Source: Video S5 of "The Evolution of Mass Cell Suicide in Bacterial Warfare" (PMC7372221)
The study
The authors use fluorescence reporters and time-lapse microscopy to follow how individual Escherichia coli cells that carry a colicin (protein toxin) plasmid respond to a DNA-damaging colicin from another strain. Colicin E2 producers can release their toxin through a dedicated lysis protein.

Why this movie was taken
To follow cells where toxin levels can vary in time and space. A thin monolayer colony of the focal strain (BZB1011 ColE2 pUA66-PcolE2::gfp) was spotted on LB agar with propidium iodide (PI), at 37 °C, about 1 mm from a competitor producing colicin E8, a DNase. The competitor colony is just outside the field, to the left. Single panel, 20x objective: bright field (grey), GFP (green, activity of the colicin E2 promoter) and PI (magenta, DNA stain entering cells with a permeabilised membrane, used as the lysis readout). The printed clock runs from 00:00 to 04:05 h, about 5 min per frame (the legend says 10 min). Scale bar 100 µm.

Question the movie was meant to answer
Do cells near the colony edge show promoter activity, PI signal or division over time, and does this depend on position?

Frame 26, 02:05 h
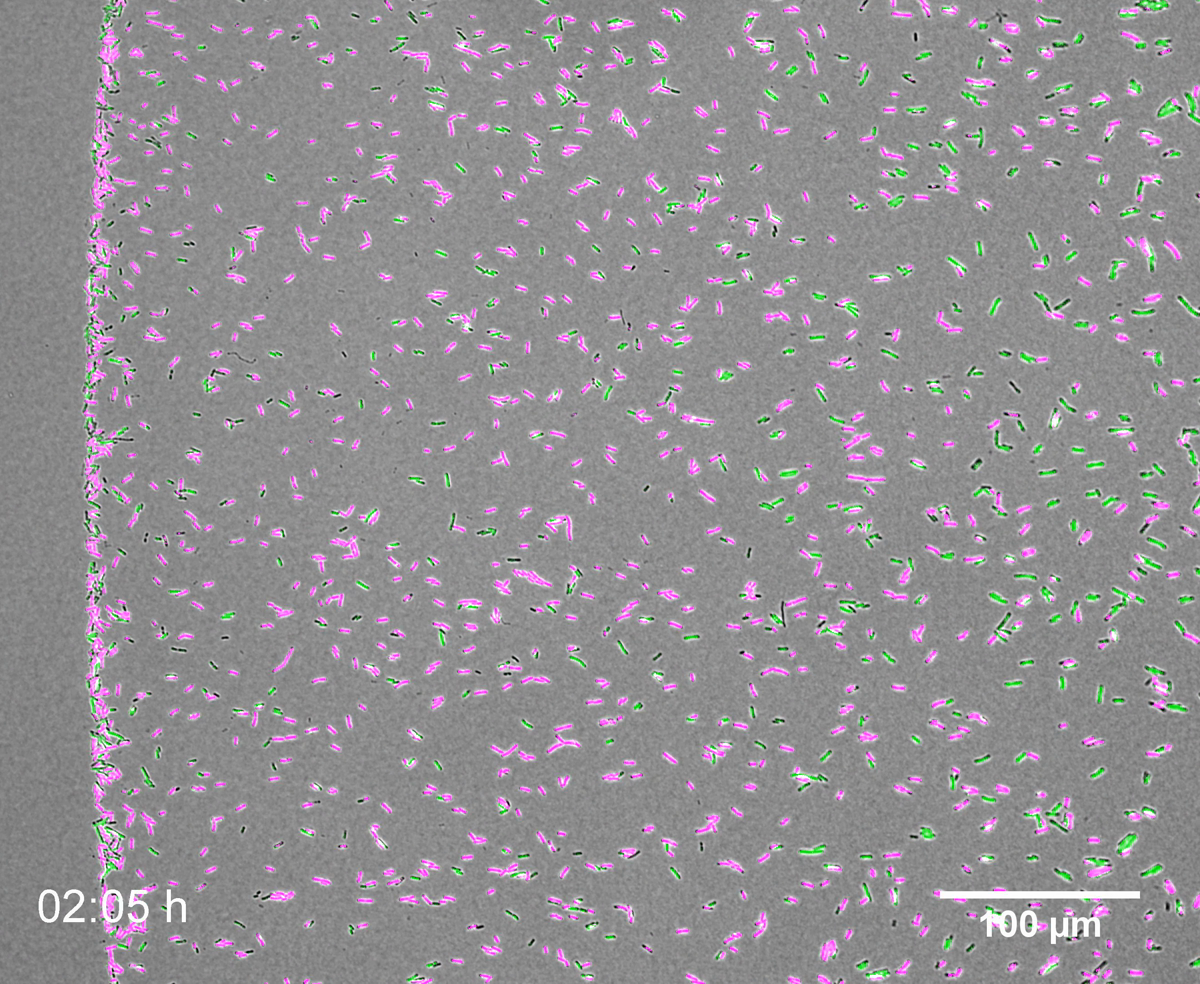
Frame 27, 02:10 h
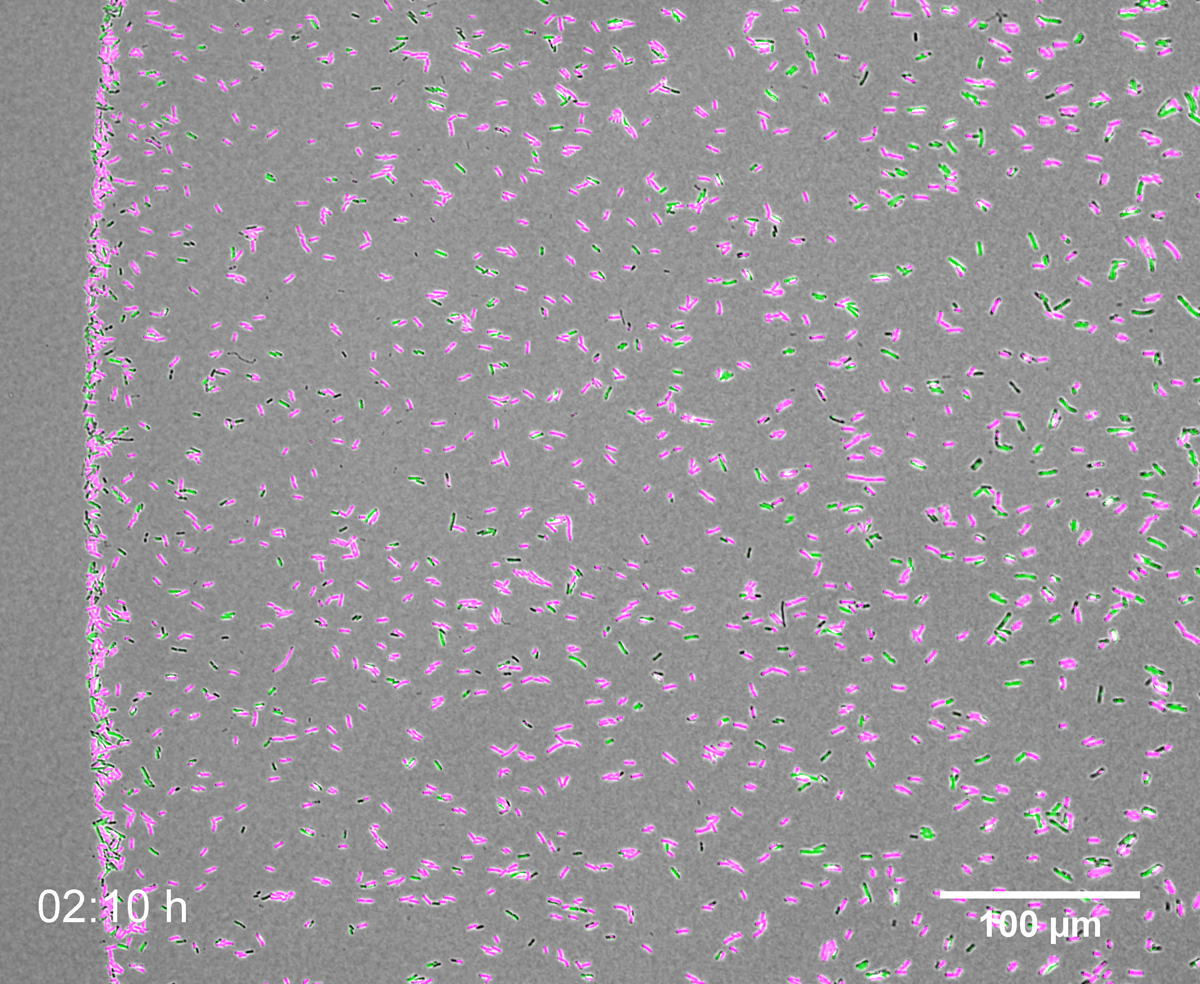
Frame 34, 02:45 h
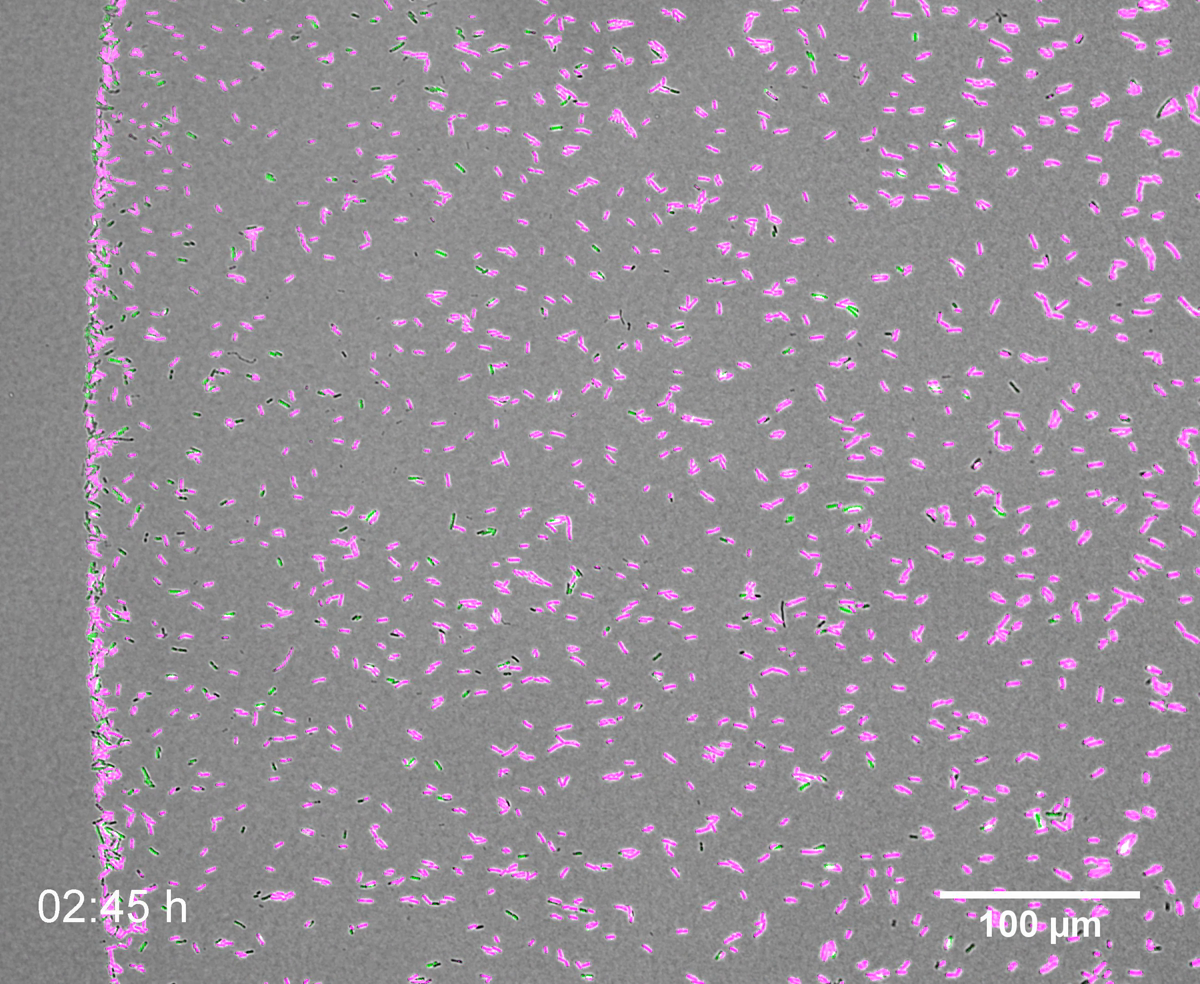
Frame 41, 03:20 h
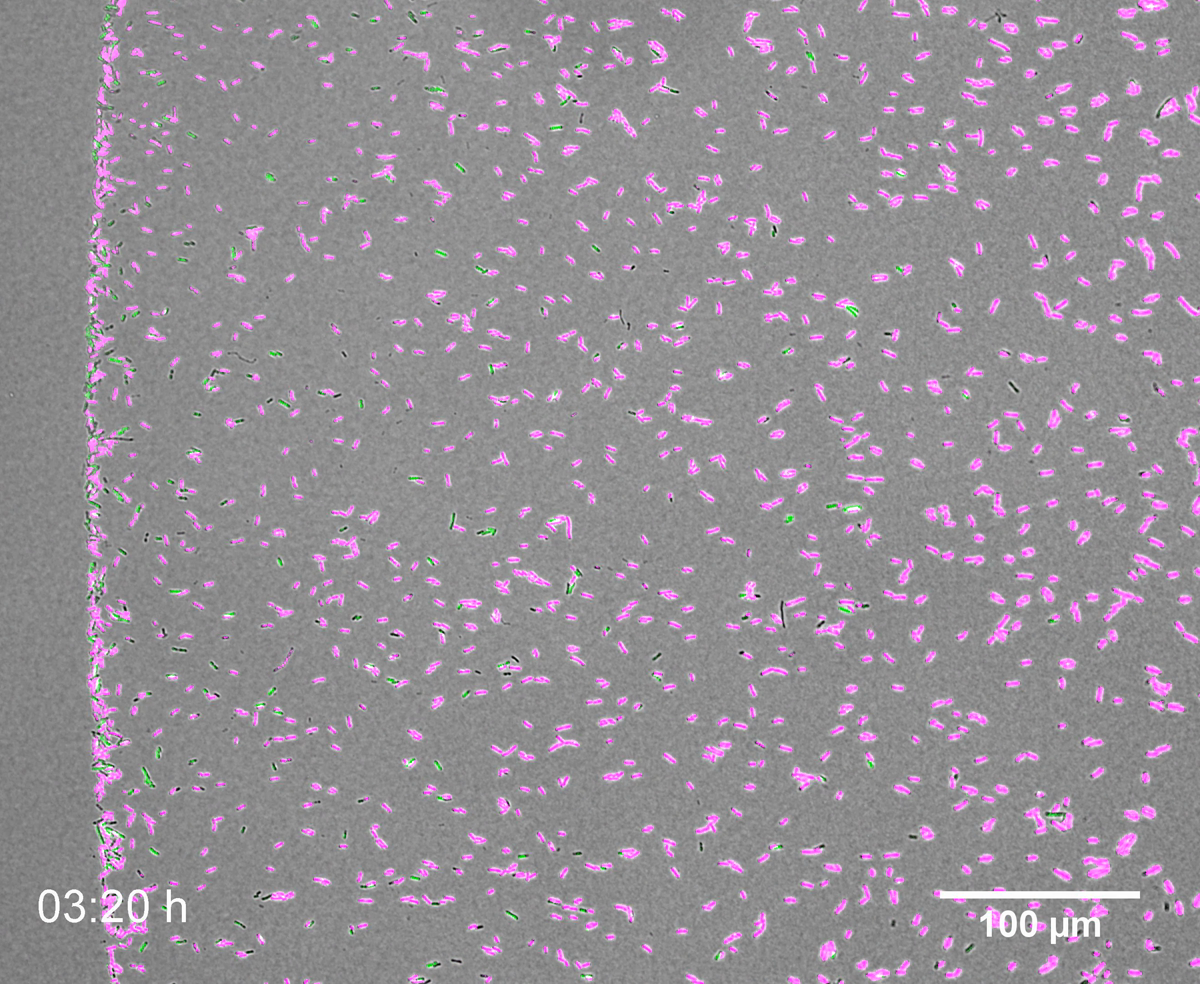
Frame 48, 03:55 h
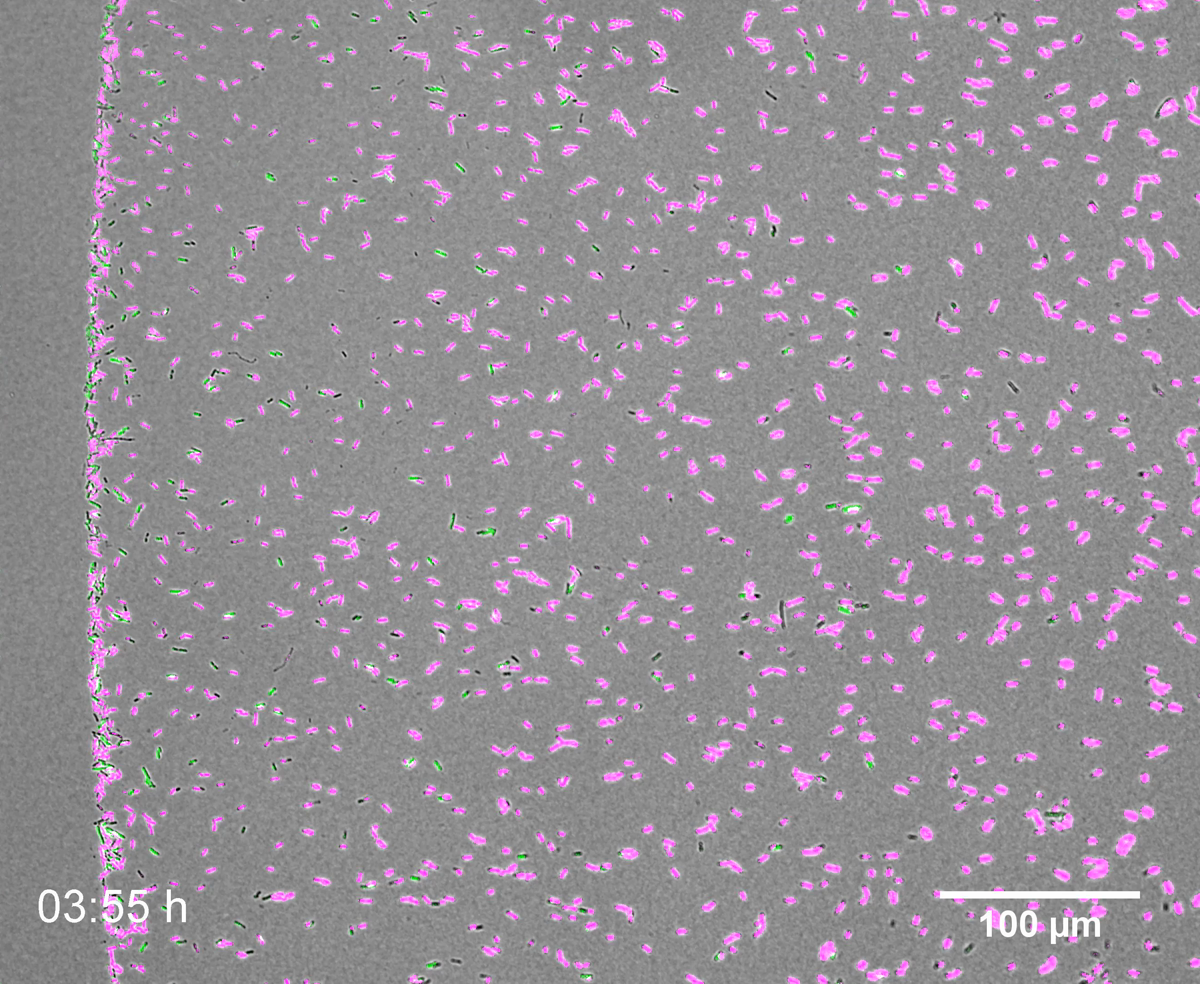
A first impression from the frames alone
Cells nearest the toxin retain GFP and exclude PI for hours, so lysis is less complete where exposure began first. Seen: a GFP-positive, PI-negative minority persists from about 02:10 to 04:05, mainly toward the competitor, while the later-responding interior lyses more completely. Earlier notes find that their GFP stopped rising by about 01:45. Inference: heavy DNase damage may destroy the plasmid or chromosome template, or halt expression, before lysis protein reaches its threshold. Suicide would then work best at intermediate dose. Dormancy, low lysis-protein translation or failed phospholipase activation could look the same.

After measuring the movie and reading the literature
Edge cells switch on toxin promoter without bursting
Within this one movie, bacteria nearest the rival colony were more likely to switch on their toxin promoter and then stay unburst (28 of 209 isolated cells or small cell groups, against none of 172 farther in), an edge effect the source paper already measured and attributed to cells being killed before they can burst.

Toxin dose, lysis protein, DNA integrity and viability cannot be read from this movie, so the reader's mechanism is untested here. What can be tested is who lyses, where and when.

The spatial observation is real. Among isolated objects (single cells or small groups) that switched on the colicin promoter, 30 of 209 within 300 um of the margin were scored as never taking up propidium iodide, against 0 of 172 farther in. Inspection of all 30 removed two that had briefly stained, leaving 28. The contrast survives four threshold sets and adjustment for size and onset. Across all segmented cells the unlysed share falls from 26% near the margin to 0 of 172 at the far side, though absolute percentages depend on the PI threshold. Most edge cells do lyse.

Holdouts are not merely slow. Lysing cells stain about 45-50 minutes after turning green, and in the outer zone none lyses after 02:25. In 24 of 30 holdouts GFP stays flat within 25% after about 01:40, and none grows appreciably.

The best explanation is the authors' own: strong or fast DNase colicin exposure stops some cells before the lysis protein reaches threshold. Their titration supports it, with 6.3% lysis at the highest dose and 84.7% at 1%. In this movie, matched holdouts grew less than lysing neighbours (17 of 24 sets, p = 0.01).

Three measurements go against a simple version. Near the margin, later-responding cells are more often holdouts (17 of 82) than early ones (13 of 114). Matched for onset, size and place, holdouts show the same GFP per area 15 minutes after onset (ratio 0.98). And a GFP plateau also occurs in colicin-free cells at the 1% dose (Fig. S1C; Video S4), so it is no sign of template destruction. A pre-existing difference in cell activity, or variable lysis-protein control, remains possible.

The paper reports the finding: 75.5% lysis at the edge against 97.3% deeper, unlysed edge cells in this video failing to divide, and a peak at intermediate distance, plotted in Fig. 3B from three replicates and drawn in Fig. 4B. No other movie I opened repeats this reporter in a gradient. An earlier mitomycin study (PMC4353708) concluded that all cells respond and lyse at high stress, but it used another inducer and no gradient.

What remains is small: in this single field, edge holdouts start the promoter response much as their lysing neighbours do, then stop short of lysis. I score it as already in the source.

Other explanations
1. Starting-state difference (slower or less active cells, perhaps commoner at the margin): about 15%. For: holdouts grow less before lysis time and start GFP later; short unresponsive cells occur at uniform dose. Against: initial size is not a significant predictor while distance is. Growth before exposure was not measured, so this stays open.
2. Dose-independent variation in lysis-protein control or phospholipase activation: about 7%. For: GFP 15 min after onset matches that of lysing neighbours (ratio 0.98), so promoter activity alone does not separate the fates. Against: by itself it predicts no gradient.
3. Artefact (PI threshold, PI fading, bleed, focus): under 3% for the gradient. It did mis-score 2 of 30 objects, and absolute percentages shift with threshold, but the near-far contrast survives every setting.
4. Slow lysis cut off by the end of the movie: unlikely; 95% of lysing objects do so within 66-70 min of onset, and the holdouts stay PI-negative for over an hour and a half longer.

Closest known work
PMC7372221 (opened; the source): same movie, same edge deficit, same intermediate-dose optimum, same early-death explanation. Left as new: only the per-cell timing of the holdouts in one field. PMC4353708 (opened, passages): single-cell colicin E2 toxin and lysis-gene reporters under mitomycin C; synchronised response at high stress, and its discussion says that at high stress all cells respond and lyse; different inducer, no gradient, no competitor. PMC5157957 (abstract opening only, not opened): post-transcriptional control of colicin E2 and lysis-gene expression.

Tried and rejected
Lower GFP in holdouts as a marker of arrested expression: present in raw outer-zone data, gone after matching. Earlier exposure of the individual holdout: contradicted, since later responders nearby are more often holdouts. GFP plateau as evidence of template loss: rejected because colicin-free cells plateau too. My earlier '30 of 209' and 'rises for about 40 min': corrected to 28 of 209 and a median rise of 20 min from detectable onset to 90% of plateau. Raw time of maximal GFP: spoiled by the late brightness step. Video S6: constitutive GFP and rotating view, not measured. S3 automated green count: missed a dim holdout visible by eye, so not used.

